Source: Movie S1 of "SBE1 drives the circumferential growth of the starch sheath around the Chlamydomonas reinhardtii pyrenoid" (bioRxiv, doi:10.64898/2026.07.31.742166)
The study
The authors use live confocal microscopy of the single-celled green alga Chlamydomonas reinhardtii to ask how starch granules are shaped around the pyrenoid, the CO2-fixing compartment inside the chloroplast.

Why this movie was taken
It is part of the basic description, in otherwise wild-type cells, of starch during a change in CO2 supply. Cells were grown in minimal medium without acetate at high CO2 (3%), then placed under an agarose pad at air level CO2 (0.04%) in continuous light; imaging began within about 20 min. Green is STA2-Venus, a tagged granule-bound starch synthase used as a starch marker. Magenta is chlorophyll autofluorescence, showing the chloroplast. The pyrenoid has no marker of its own. Single panel with several cells; each frame is a maximum projection of a confocal z-stack, denoised and deconvolved. Images were taken every 15 min; the printed clock runs from 0 to 480 min. Scale bar 10 µm.

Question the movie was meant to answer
In individual living cells, does the amount, position or shape of the starch signal change after the move to low CO2, and if so where and when?

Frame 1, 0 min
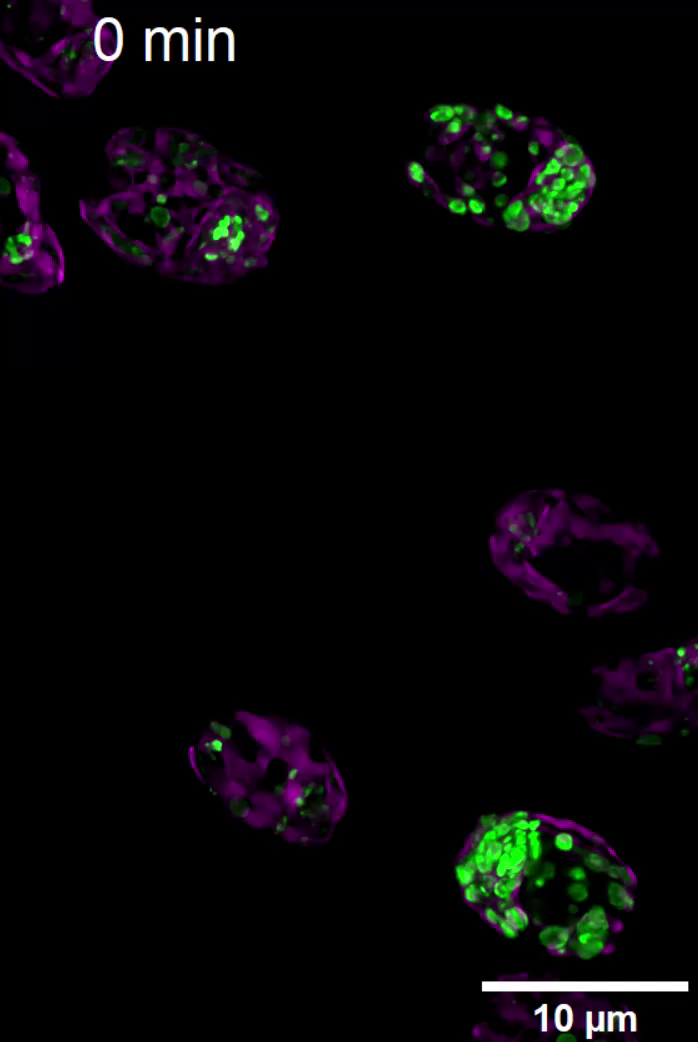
Each Chlamydomonas cell holds one cup-shaped chloroplast, outlined by chlorophyll, with a pyrenoid normally embedded in its thick base. There Rubisco condenses into a matrix crossed by thylakoid tubules that deliver CO2. From other work, cells at high CO2 keep much of their starch as granules in the stroma. When CO2 falls they induce a CO2-concentrating mechanism and build curved starch plates around the pyrenoid, thought to slow CO2 leakage. STA2 makes amylose within granules, so STA2-Venus marks starch, though its brightness also depends on how much tagged protein a cell makes. The experiment asks whether starch grows, moves or changes shape as CO2 becomes scarce.

The cells start from very different states. Two are packed with granules, crowded at the presumed chloroplast base and scattered through the lobes; many are separate rounded or oval bodies, some with brighter rims. A third has a compact basal cluster and many faint granules elsewhere, and the lower starch-poor cell carries only specks. The right-hand cell is weakly labelled but already has a closed ring of starch signal about 1.6 µm across at its base, the size and place of a pyrenoid. Cell-cycle stage, stored carbon or reporter expression could explain these differences. Up to 20 min at low CO2 have already passed, so this ring may predate the shift or be an early response.

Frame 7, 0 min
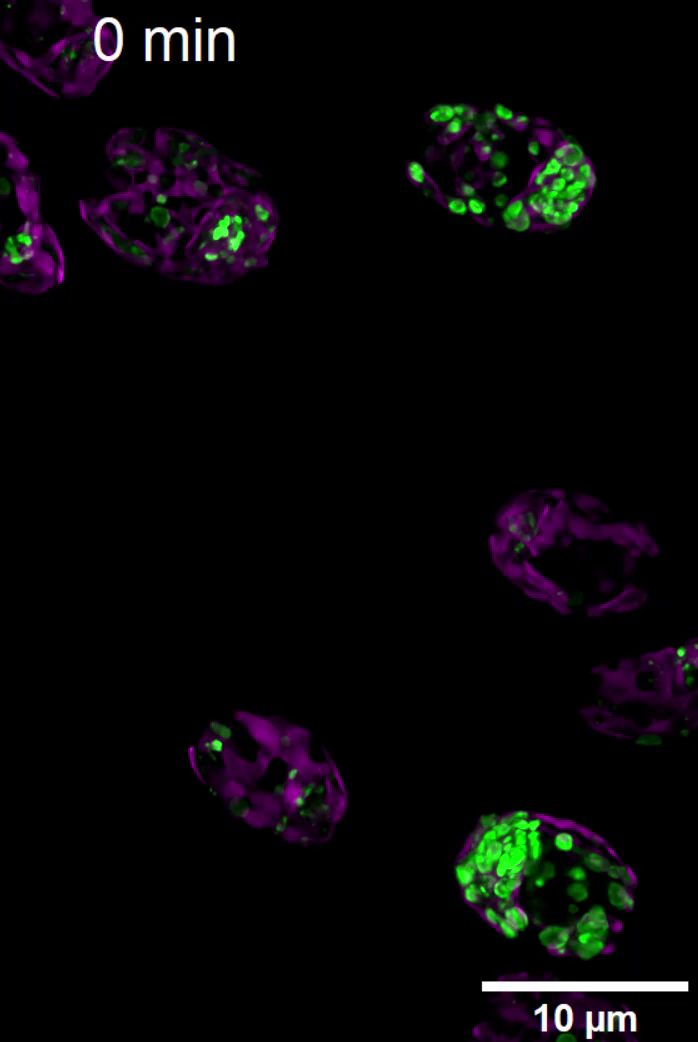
The cells have not visibly changed, because no biological time has passed: the clock still reads 0 min, and every granule and chloroplast lobe sits where it was, so this is the same time point held on screen. It therefore says nothing yet about how stable the starch is or whether the cells have begun responding to low CO2.

The starting state remains the baseline for each cell. The two granule-packed cells will test whether existing starch is lost, moved or reshaped. The right-hand cell, with its faint basal ring, will test whether a sheath that already exists grows, and the lower starch-poor cell, with only specks, whether new starch appears around the pyrenoid. The cell with a compact basal cluster is an intermediate case; its cluster may lie at the pyrenoid, but without a pyrenoid marker that is a guess from position.

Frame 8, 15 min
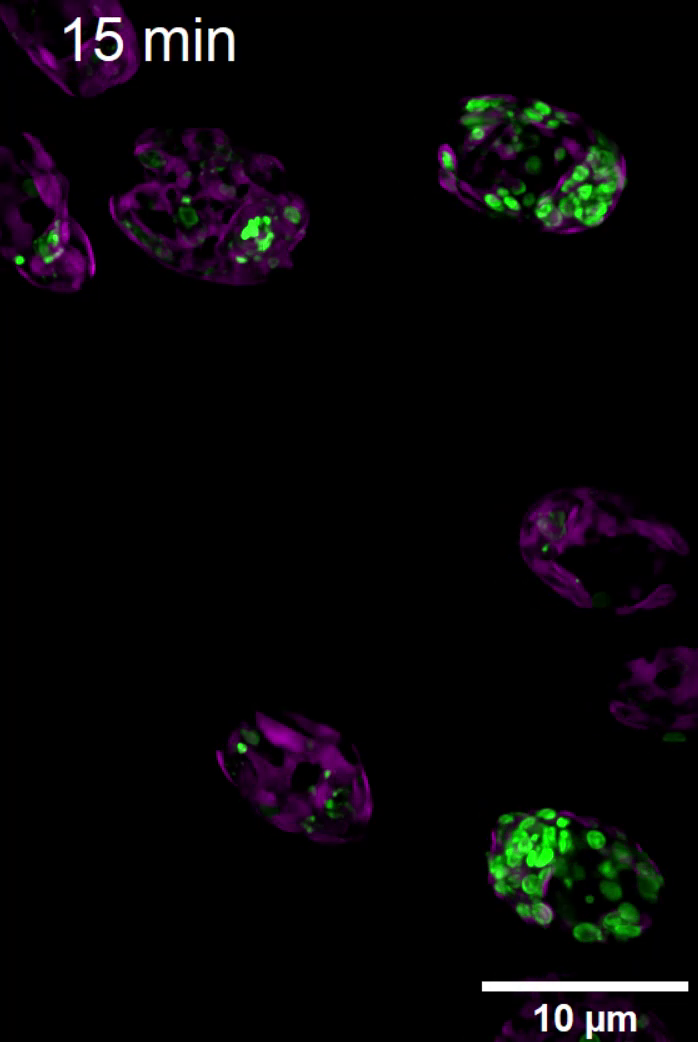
The cells keep essentially the same starch distribution in these first 15 minutes. The two granule-packed cells still hold separate oval granules at the chloroplast base and through the lobes, and the lower starch-poor cell still carries only specks, so stored starch is neither rapidly dissolved nor moved wholesale to the pyrenoid. All cells shift together, which is sample drift, not swimming.

Within the packed cells, basal granules sit in slightly different arrangements and look more distinct. They may have been nudged as the chloroplast or cell turned slightly, but a small change in the depth sampled could do the same. The right-hand cell's faint basal ring is closed again at about the same size, so it is a real structure: starch already surrounds the presumed pyrenoid of at least one cell.

In other work, CO2-concentrating genes switch on within the first hour or so, and a well-defined STA2-Venus ring is seen by 3 hours at low CO2 [PMC13167743]. Most cells here are probably signalling and changing expression before their starch visibly responds.

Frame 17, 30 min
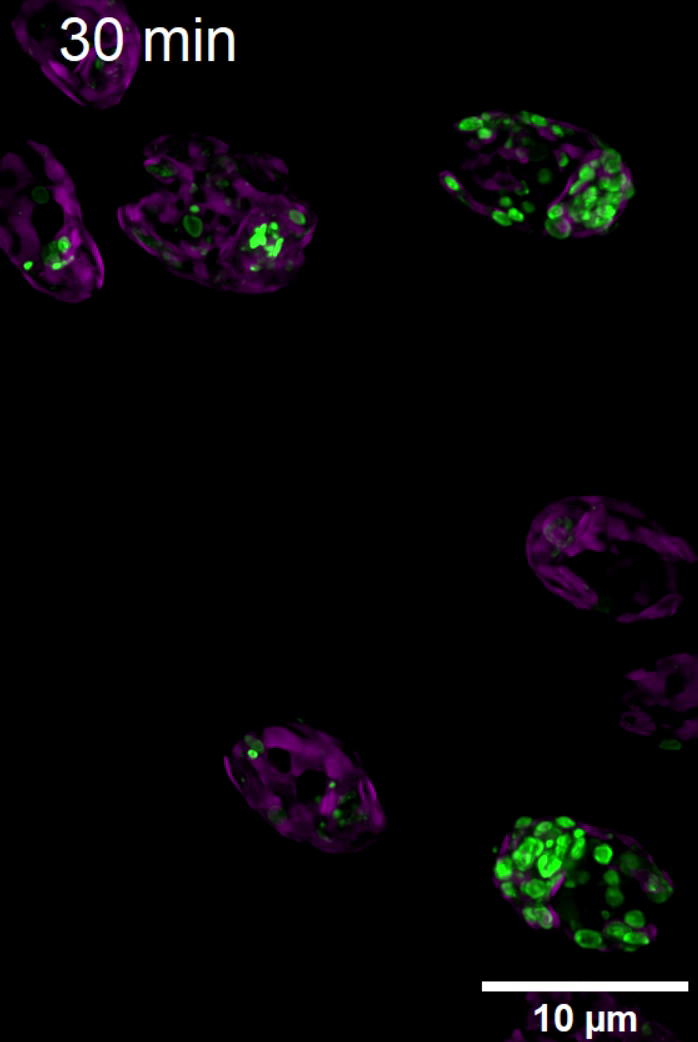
The cells still hold most of their starch 30 minutes into the recording, but the stromal signal is already starting to weaken. In the granule-packed cells, individual granules can be matched between time points and the dense basal groups persist, while their overall STA2-Venus is about a quarter to a third lower than at the start. Chlorophyll also dims in these two cells, so a turn or a shift in sampled depth explains part of that. In the lower starch-poor cell, however, the specks have lost about a third of their signal while chlorophyll has barely changed, which fits early breakdown of stromal starch or loss of tagged enzyme from it.

The right-hand cell's basal ring keeps its size, about 1.7 µm, so a thin sheath around its presumed pyrenoid is stable rather than newly appearing. The compact basal cluster in the intermediate cell remains irregular. Underneath, cells are probably still inducing their CO2-concentrating machinery, which these markers cannot show.

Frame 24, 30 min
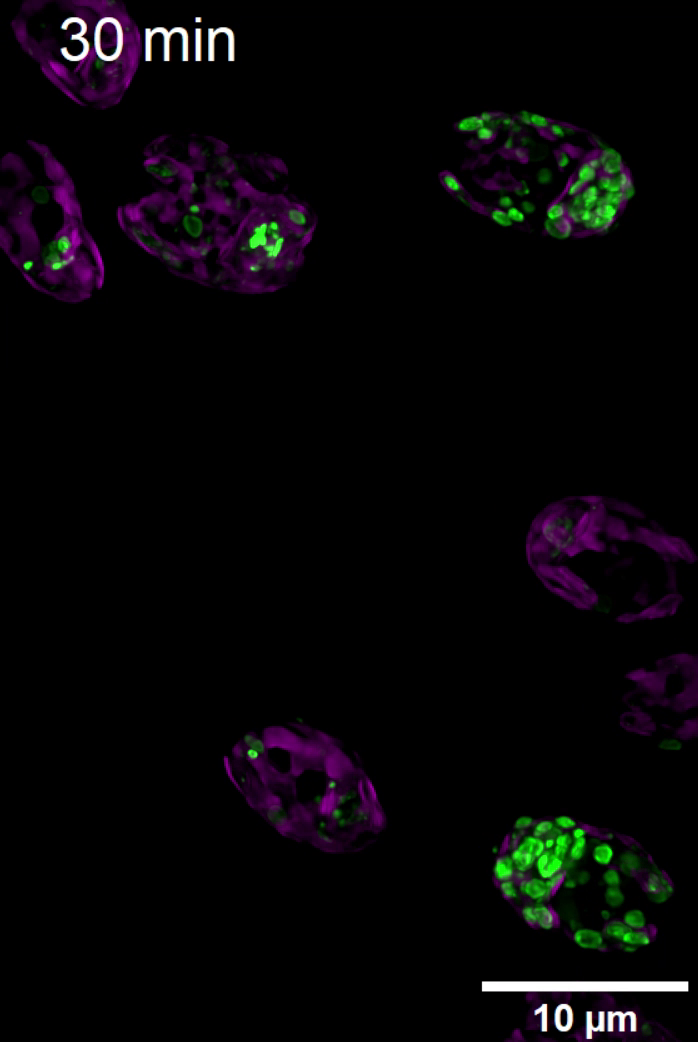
The cells show no change here because the clock still reads 30 min: this is the same time point held on screen, so it adds no evidence about the speed of the response to low CO2.

The held view does clarify the intermediate cell. Its basal starch consists of several short, bright bodies packed close together, within a rounded part of the chloroplast partly edged by a curved chlorophyll band. That is where a pyrenoid could sit, and the pieces might be early or leftover pyrenoid starch, but a tight group of stromal granules would look much the same in projection.

The same cell also has a dim oval disc farther forward, with a brighter rim, that probably is not starch. The leftmost, right-hand and lower starch-poor cells each show one similar dim disc, roughly 1 µm across, away from the base, although their starch labelling differs greatly. One per cell and of this size fits the eyespot, the carotenoid-rich plate at the chloroplast edge, about 1 µm wide in wild type [PMC3276157]. Carotenoid autofluorescence is a likely source of the signal, but nothing here identifies it directly.

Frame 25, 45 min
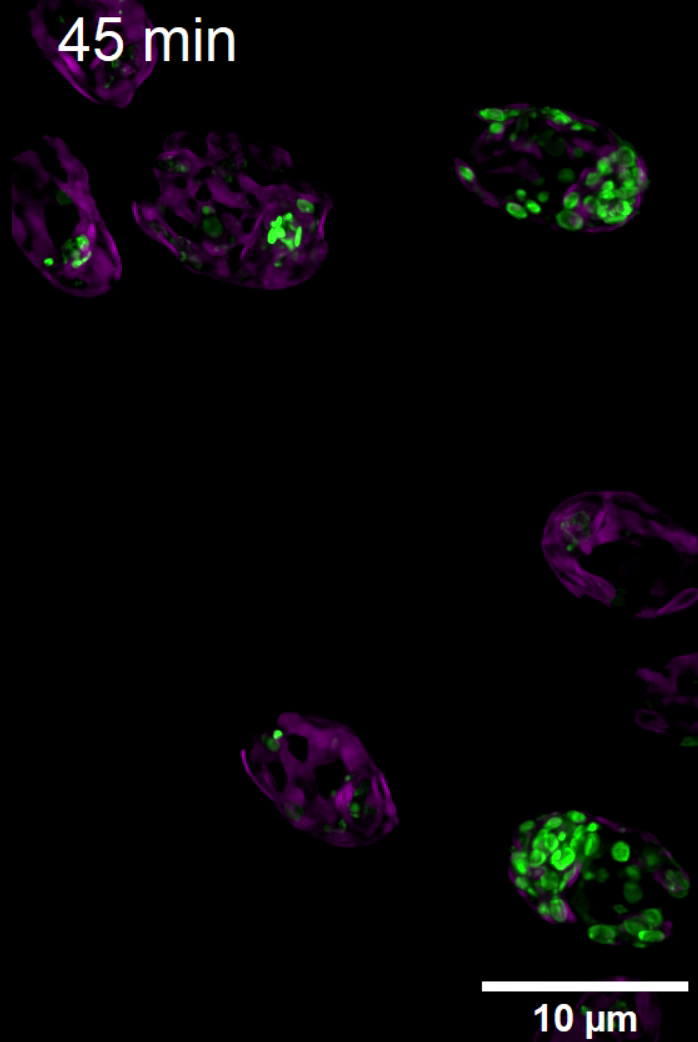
The cells are now losing stromal starch signal, without relocating their granules, 45 minutes into the recording. The small granules scattered through the intermediate cell, and the specks of the lower starch-poor cell, have each lost nearly half their STA2-Venus since the start while chlorophyll there hardly changed, so neither a turn nor a depth shift explains it well. The basal signal of the intermediate, leftmost and right-hand cells holds steady over the same time, which argues against uniform bleaching. Breakdown of stromal starch, or loss of tagged enzyme from it, is the likelier cause. The packed cells also dim, but their chlorophyll falls too, so depth may contribute there.

In the lower packed cell, a distinctive notched granule and its neighbours can be matched one to one, so the granules are stable bodies held in place in the stroma. The notch may be uneven growth or two overlapping granules. Several basal granules show STA2-Venus mainly at their rims, perhaps because the enzyme sits near the growing surface, though focus also affects this. The right-hand cell's basal ring stays closed, and the intermediate cell's cluster still consists of separate short pieces.

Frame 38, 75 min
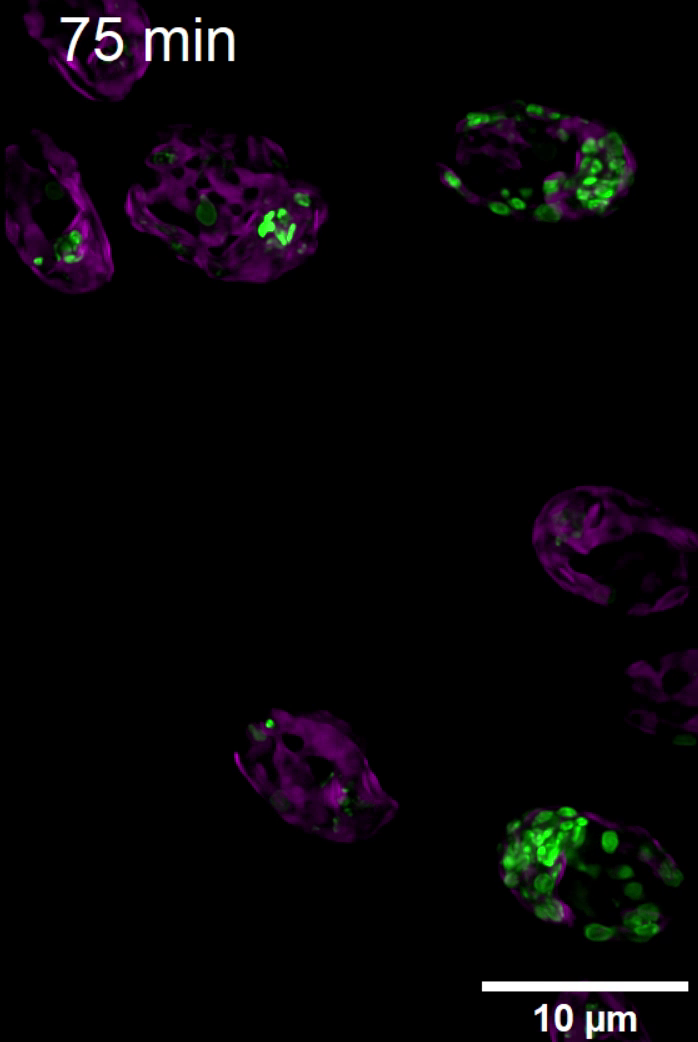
The cells keep drawing down stromal starch signal by 75 minutes, and the first sign of new pyrenoid starch appears in the intermediate cell. Its basal short rods and rounded pieces persist, but a faint patch of STA2-Venus now lies in the open gap between them, and the cluster's outline has widened from about 1.7 to 1.85 µm since the start. A thin young plate growing at the presumed pyrenoid surface would look like this. The same cell's scattered granules are at about half their starting signal while its chlorophyll is no dimmer.

In the upper packed cell, basal granules look smaller and more separate, with more chlorophyll showing between them, and granules along one lobe are less prominent; the lower packed cell's base likewise shows smaller bodies. Starch breakdown could release carbon while CO2 limits fixation, but the upper cell also turned over this interval, so the size of its loss is uncertain.

The intermediate cell's forward disc, the probable eyespot, stands out more because the small granules around it fade. The leftmost cell's basal cluster looks more compact and partly ring-like, and the right-hand cell's basal ring is still closed.

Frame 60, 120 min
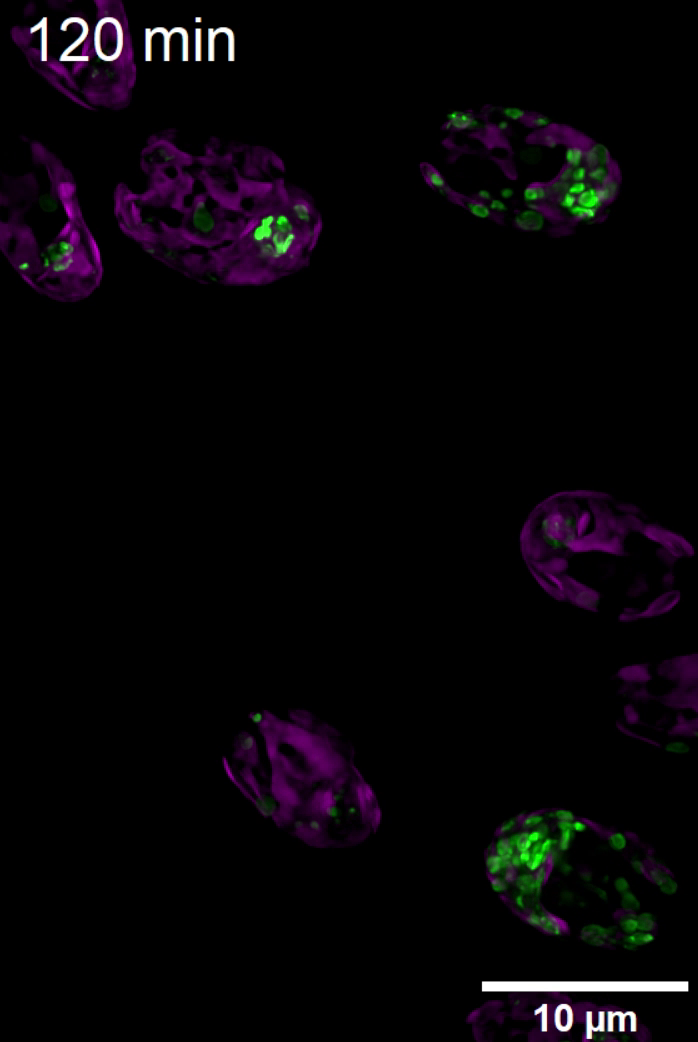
The cells continue to lose stromal starch signal while the intermediate cell adds to its pyrenoid starch. In the upper packed cell, chlorophyll at 90 minutes is back near its starting level, yet STA2-Venus outside the base is about 40% lower, so turning or depth cannot account for the whole loss. In the lower packed cell, STA2-Venus dims and several lobe granules look smaller by 120 minutes, though its crowded base persists. The intermediate cell's scattered granules are down to about a third of their starting signal. Bleaching could contribute, but pyrenoid-sized signal in other cells does not fall in step.

In the intermediate cell, the faint plate in the gap between the basal pieces is clearer and the cluster now spans about 1.9 µm, with the pieces curving round a common centre though gaps remain. Local growth around the matrix is the simplest reading; tagged enzyme binding to starch already there is the alternative. The right-hand cell's basal ring is still closed, about 1.7 µm across and no brighter than at the start, so its sheath is being kept rather than begun. By now, in other work, CO2-concentrating genes are strongly induced.

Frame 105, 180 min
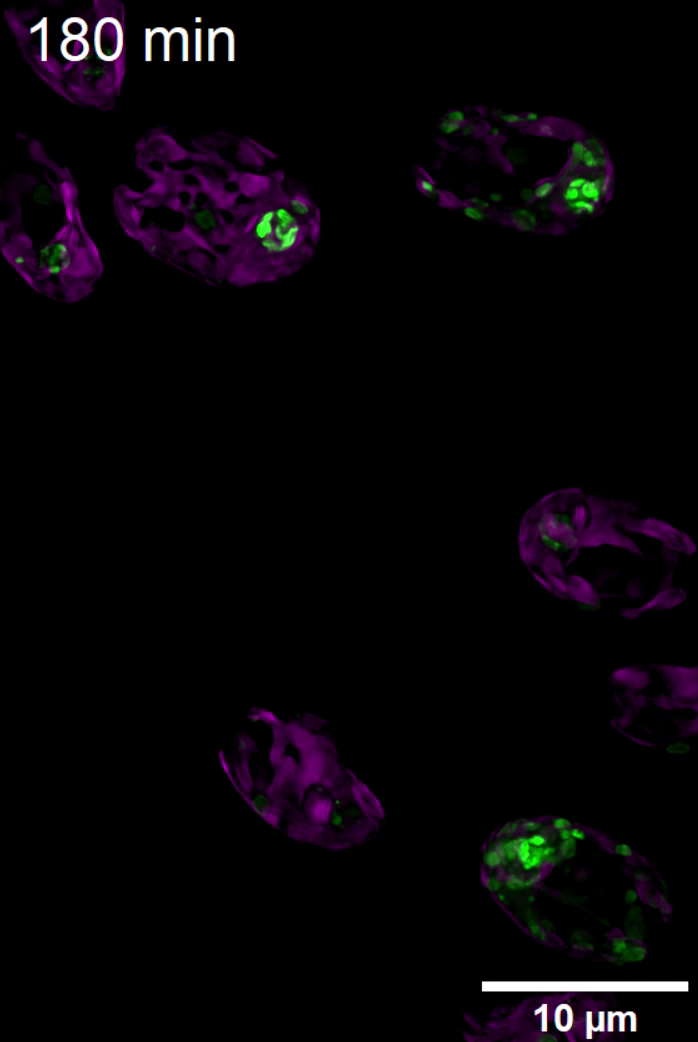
The cells now appear to be building starch around the pyrenoid. In the intermediate cell, the gap between the older basal pieces fills with thinner, dimmer plates, most clearly from 150 to 165 minutes, and by 180 minutes the starch forms a nearly closed, rounded shell about 2 µm across, its plates separated by narrow dark seams. The plates fill in where they lie, with no granules seen travelling in, which favours local growth. In other work, thylakoid tubules enter the pyrenoid through gaps between plates, so the seams may be such openings.

The upper packed cell's basal granules likewise resolve into a compact rosette of bright plates, its bright basal area narrowing from about 2.3 to 1.7 µm as the granules around it fade. The leftmost cell's cluster becomes rounder and more ring-like, and the right-hand cell's closed sheath brightens and widens slightly, to about 1.8 µm. The lower starch-poor cell keeps only a few specks, so timing or capacity differs between cells.

Lobe granules in both packed cells dim or shrink while basal signal stays bright. Bleaching alone would not readily explain that contrast; carbon may be moving from stromal to pyrenoid starch, but tagged enzyme relocating could contribute.

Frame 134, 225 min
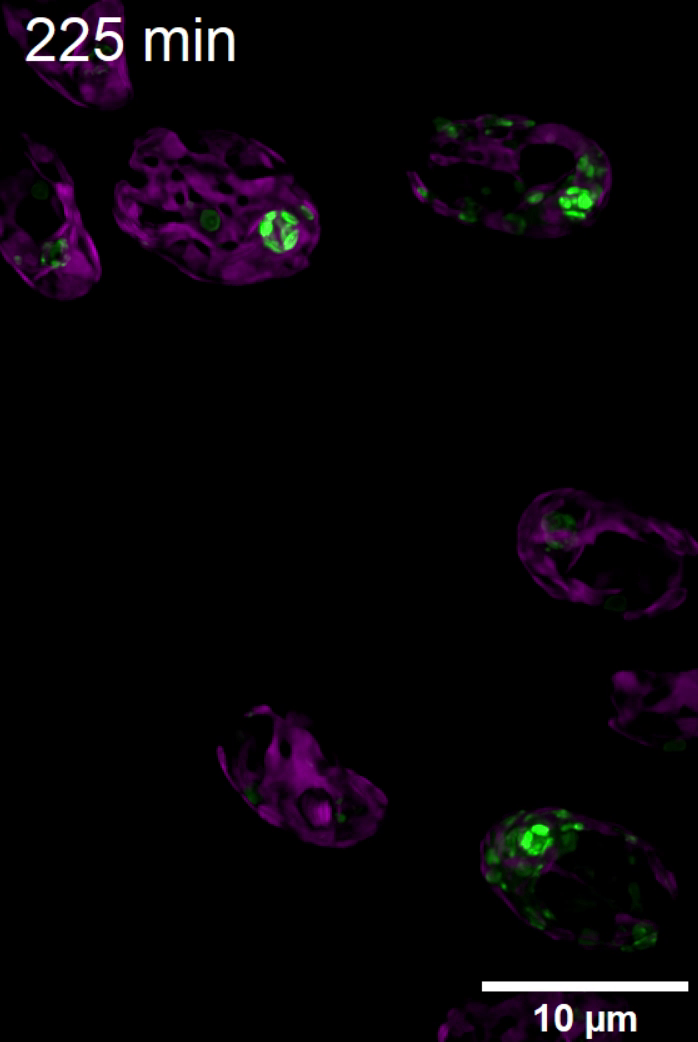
The cells keep consolidating starch around the pyrenoid, and the lower packed cell now joins in. Its crowded base narrows by 195 minutes, and by 225 a compact ring of bright plates about 1.6 µm across stands out around a small dim centre, while the granules around it and in the lobes dim or shrink. This repeats, in another cell, the contrast between pyrenoid gain and stromal loss. Stromal breakdown could feed plate growth, although new photosynthate or relocated STA2-Venus could also contribute.

The intermediate cell's plates fit together more closely, with only fine seams left, as expected if neighbouring plates grow edge to edge, and its shell stays about 2 µm wide. Almost all its scattered granules have now faded; the forward disc persists, as an eyespot would. The upper packed cell keeps its rosette of thick plates.

The right-hand cell's sheath is fuller and slightly wider, about 1.9 µm, though still weakly labelled. The lower starch-poor cell is down to one or two basal specks. The leftmost cluster shows separate bright pieces around a common centre, at the same size as before.

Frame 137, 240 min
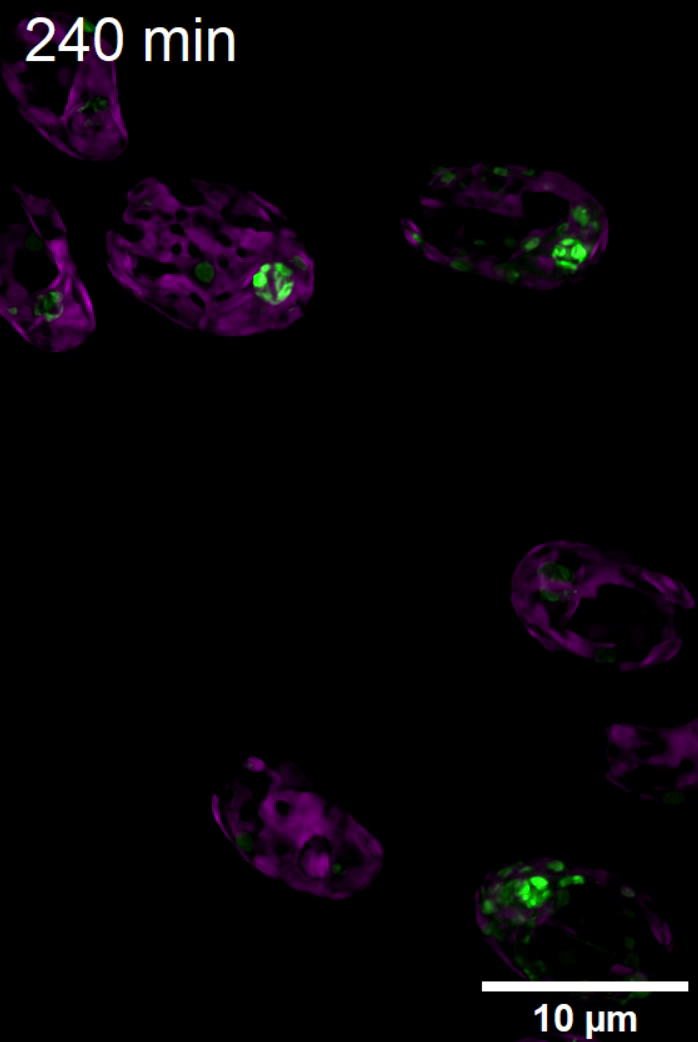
The cells mainly hold the pyrenoid starch they have built, with little net change in 15 minutes. In the intermediate cell, the shell keeps its size and its thick plates, and dark seams still run between them. If growth continues, it is probably slow thickening rather than new assembly. The forward disc is evenly dim now rather than rim-bright; for a thin plate such as an eyespot, a small change in tilt or sampled depth would do that, so it says nothing about starch growth.

The upper packed cell's rosette resolves into tightly fitted plates. In the lower packed cell, lobe granules dim further while basal plates stay bright, although its ring is less distinct; all cells have shifted in the field, so a change in sampled depth may contribute. The leftmost cluster again forms short arcs around a dim centre, making a small starch sheath more plausible.

The lower starch-poor cell has a dark rim around a rounded patch at its base that is bright in chlorophyll. A pyrenoid matrix should hold little chlorophyll, so this is more likely a gap in the chloroplast with a strand of thylakoid inside it; the last basal speck lies beside it, not around it.

